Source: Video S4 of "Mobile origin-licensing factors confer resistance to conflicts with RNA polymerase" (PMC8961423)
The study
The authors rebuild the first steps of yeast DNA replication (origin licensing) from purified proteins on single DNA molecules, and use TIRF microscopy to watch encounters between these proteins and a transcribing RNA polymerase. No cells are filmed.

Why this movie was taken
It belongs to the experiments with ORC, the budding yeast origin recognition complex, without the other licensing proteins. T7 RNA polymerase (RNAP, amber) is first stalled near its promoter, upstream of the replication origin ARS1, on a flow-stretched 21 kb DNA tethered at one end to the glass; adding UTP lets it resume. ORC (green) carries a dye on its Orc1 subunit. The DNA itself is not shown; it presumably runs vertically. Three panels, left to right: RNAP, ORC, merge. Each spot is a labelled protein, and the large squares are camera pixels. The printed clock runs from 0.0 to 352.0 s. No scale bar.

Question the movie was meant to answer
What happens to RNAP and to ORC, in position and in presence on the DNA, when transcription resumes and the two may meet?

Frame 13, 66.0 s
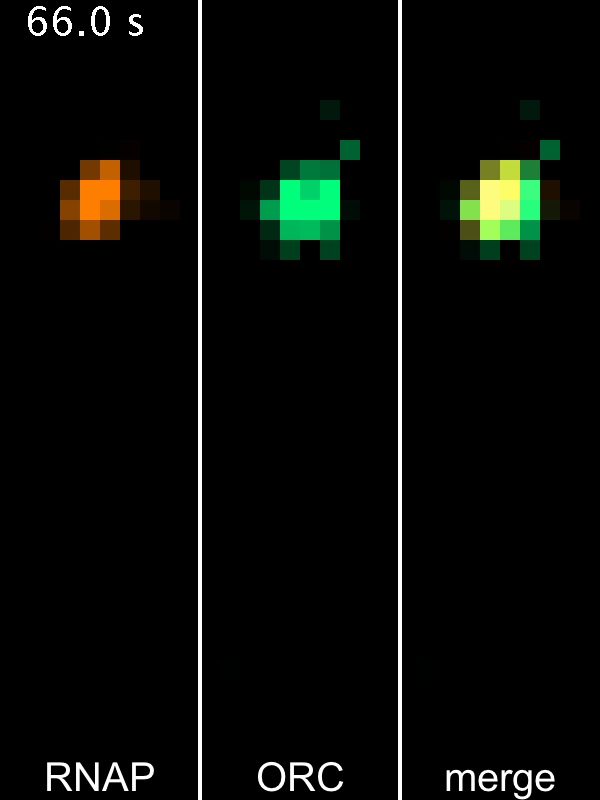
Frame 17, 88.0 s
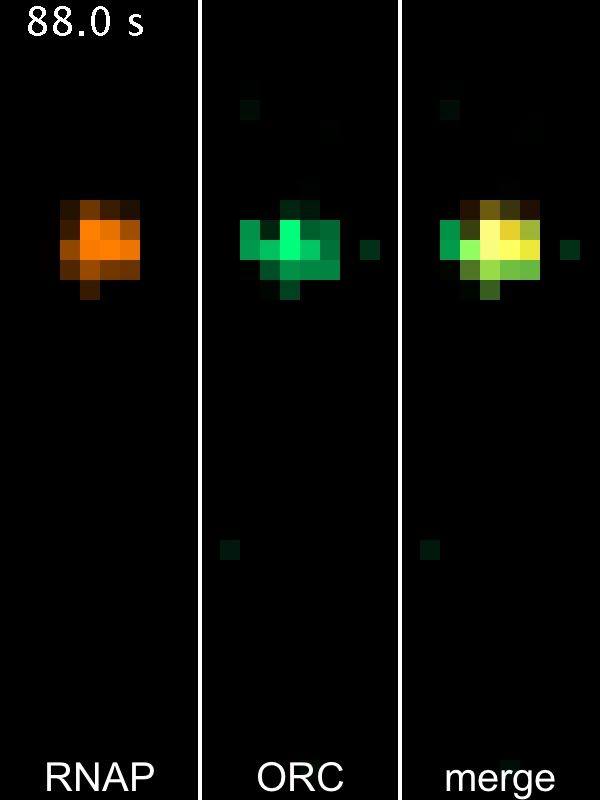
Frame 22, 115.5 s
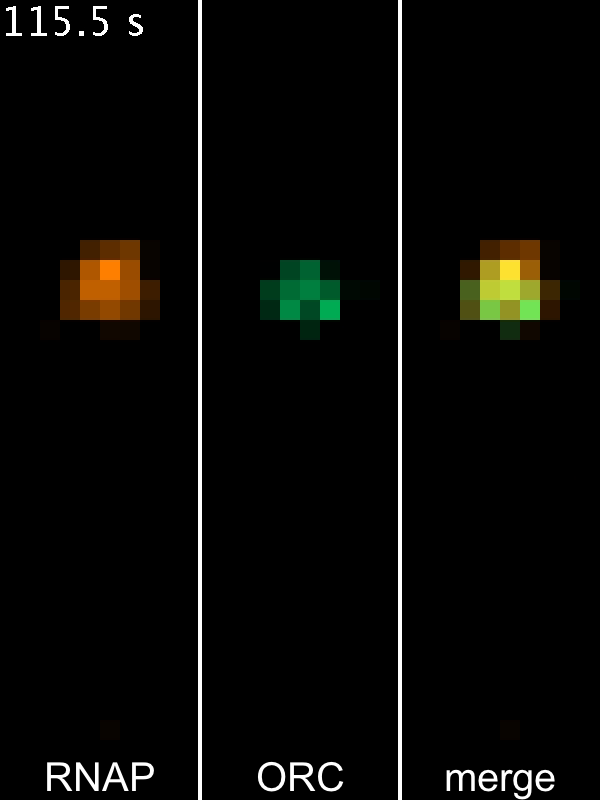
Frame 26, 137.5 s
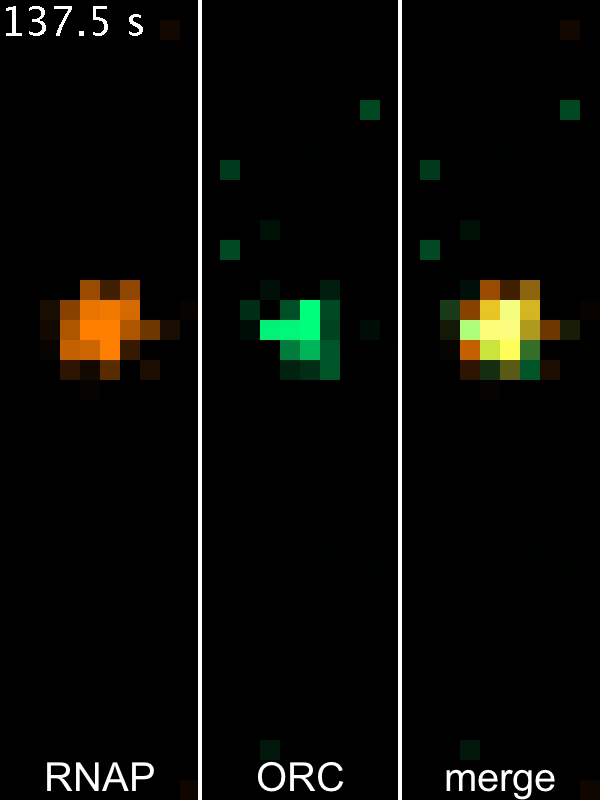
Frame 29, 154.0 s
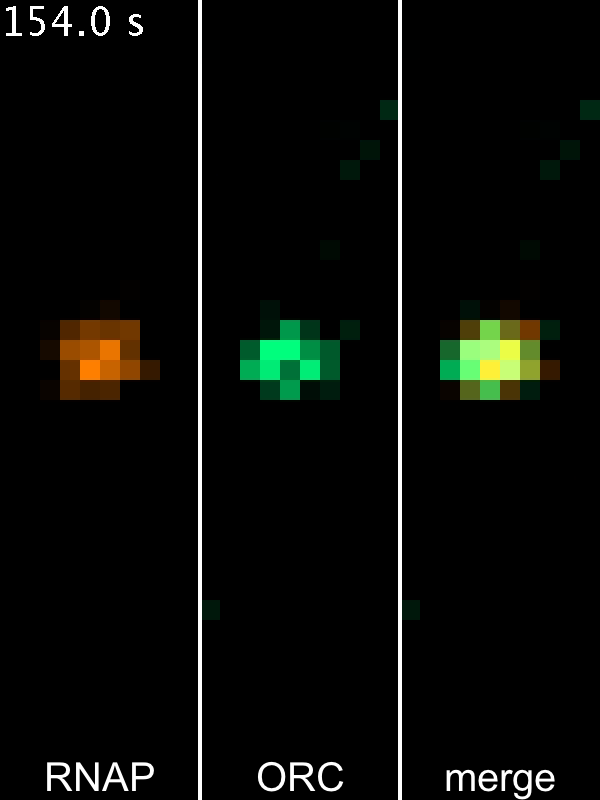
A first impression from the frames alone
ORC without Cdc6 stays on DNA under continuous pushing and never visibly re-anchors. Seen: ORC dims repeatedly (for example 115.5, 187 and 297 s) but each time recovers beside RNAP, and it makes no lasting stop while RNAP continues. Known: in structures without Cdc6, part of Orc2 occupies the ring gap, and optical-trap work reported ORC dwell times of only some 5 to 20 s in different conditions. Inference: the ring without Cdc6 may be topologically secure enough to slide, or contact with RNAP may retain ORC. The absence of re-anchoring suggests that a sliding ORC cannot recapture weaker binding sites against the motor. Rapid exchange of labelled ORC is a less likely alternative.

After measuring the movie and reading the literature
Pushed ORC stays on DNA until its end
A transcribing RNA polymerase pushes the origin-marking protein ORC about 16 kb to the end of one DNA molecule without losing it or leaving it behind; the paper already reports this, but its figures, put side by side, suggest that pushed ORC lasts several times longer than ORC the polymerase has let go, a comparison made here and not tested directly.

The first reader saw ORC travel with RNA polymerase without being lost and without stopping. For this one event that is correct. ORC is present in every frame from 66 to 335.5 s, with an offset from RNAP of 0.30 +/- 0.24 px. The pair moves steadily, about 57 nt/s when scaled to the published 16.3 kb. ORC left behind for three frames would have been caught in over 99% of simulated cases, for one frame in only 13%. The same measurement in Video S5, where RNAP bypasses ORC, gives an offset growing to -23 px. The noted dims are ordinary flicker: stationary ORC varies as much. ORC disappears at the DNA end.

The event is a main result of the paper. Fig. 5G shows it, 47% of 265 encounters are pushes, and by my count of Fig. S5K 51 of 71 pushed ORCs travel at least 14 kb.

The interpretation holds in part. Exchange is practically excluded because unbound protein was washed out before UTP. A ring secure by itself is disfavoured: the authors call ORC not topologically bound, and 87% of 69 pushed ORCs leave within 120 s once RNAP terminates. That sliding ORC cannot recapture a site against the motor is contradicted for ARS1 by one kymograph, Fig. S5O, where ORC is pushed to ARS1 and then bypassed. About weaker sites the movie says nothing firm.

That RNAP retains ORC is untested: the raw trajectories needed were not available here. Numbers the paper prints separately favour it. Of 71 pushed ORCs, 55 go at least 7 kb, about 120 s, beyond the push threshold; after termination about 9 of 69 last 120 s. Fitted lifetimes are about 600 s and 59 s. Against it, contact ejects ORC in about 17% of encounters; counting these lowers the pushed lifetime to about 380 s. Bars were read off a figure, two DNA substrates were combined, and flow presses ORC toward RNAP. Contact, a hold on RNA or single strands, and flow cannot be told apart.

Literature: Sanchez 2021 finds short-lived, diffusing ORC that halts at origins, Sanchez 2023 similarly short lifetimes, both without a motor. I found no other report of pushed ORC. Figs 6 and 7 do not test pushed ORC further. Verdict: real, and already in the source paper; what is left is a modest, untested comparison.

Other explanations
1. ORC is intrinsically secure on DNA as a closed ring and slides without help: about 15%. For: about 285 s of pushing survived; about 9 of 69 ORCs last over 120 s after termination. Against: 87% of 69 dissociate within 120 s; other groups report 5-20 s lifetimes or means mostly under 30 s, in other conditions; the authors state that ORC is not topologically bound. Not tested: Orc2-gap mutants, salt.
2. ORC has left the duplex and rides on RNAP, nascent RNA or the exposed strand: about 20%. For: near-zero offset with unknown registration, simultaneous loss at the terminator in one kymograph (Fig. S6E), the authors' suggestion of single-strand binding during bypass. Against: bypass in 21.5% of 265 encounters; in Fig. S6F and G ORC stays on or slides along DNA after RNAP goes; in this movie ORC goes first at the end. Not tested: RNase, contact mutants.
3. Rapid exchange of labelled ORC: about 2%. Free ORC was washed away and no full gap occurs. Two-colour ORC was not tried.
4. Tracking, bleed-through or registration artefact: about 3%. ORC is separate for the first ~40 s, and in Video S5 RNAP moves with no green signal.
On re-anchoring: 'a sliding ORC cannot recapture sites against the motor' is contradicted for the strong site: in the one kymograph shown (Fig. S5O) ORC is pushed to ARS1 and then bypassed there, that is, halted while RNAP continued. In Fig. S6G released ORC slides back and rebinds ARS1. For weaker sites the movie cannot tell: no second ARS is described on this DNA, and a one-frame stop would usually be missed.

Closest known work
Nearest: PMC8961423 (source, opened): same event, plotted and counted; what is left as new is only the comparison of ORC survival during and after pushing, which uses its own numbers.
PMC7998030 (Sanchez 2021, opened): ORC alone diffuses on DNA and halts at origins; single-ORC lifetimes 5-20 s, fast unbinding 8.6 s and slow 1278 s; no motor, different force, incubation and frame rate.
PMC10593741 (Sanchez 2023, opened by keyword): mean ORC lifetimes mostly under 30 s, longer near nucleosomes; no RNAP pushing in passages read.
PMC10310618 (review on RNAP roadblocks, opened by keyword): roadblocks in general; no hit on pushed ORC.
PMC12719912 (licensing review, opened by keyword): nothing on pushed ORC in passages read.
PMC6532929 (search only): RNA Pol II pushes Mcm2-7 at rDNA in cells, not ORC.
PMC13144144 (search only): yeast ORC binds single-stranded DNA, relevant to rival 2.

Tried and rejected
ORC dimming as partial loss or exchange: rejected, stationary ORC in Video S5 flickers as much. Dimming as shared DNA motion: holds for frame 14 only. Brief re-anchoring as offset dips: none below -0.19 px, but single-frame stops are mostly undetectable. ORC leading RNAP: not claimed, registration unknown. Brightening as added ORC: not supported, RNAP brightens too and jitter falls toward the tether. Bleaching as the end of ORC signal: unlikely, it coincides with arrival at the DNA end. A tenfold lifetime difference as headline: weakened, counting ejections at contact lowers it to about sixfold.

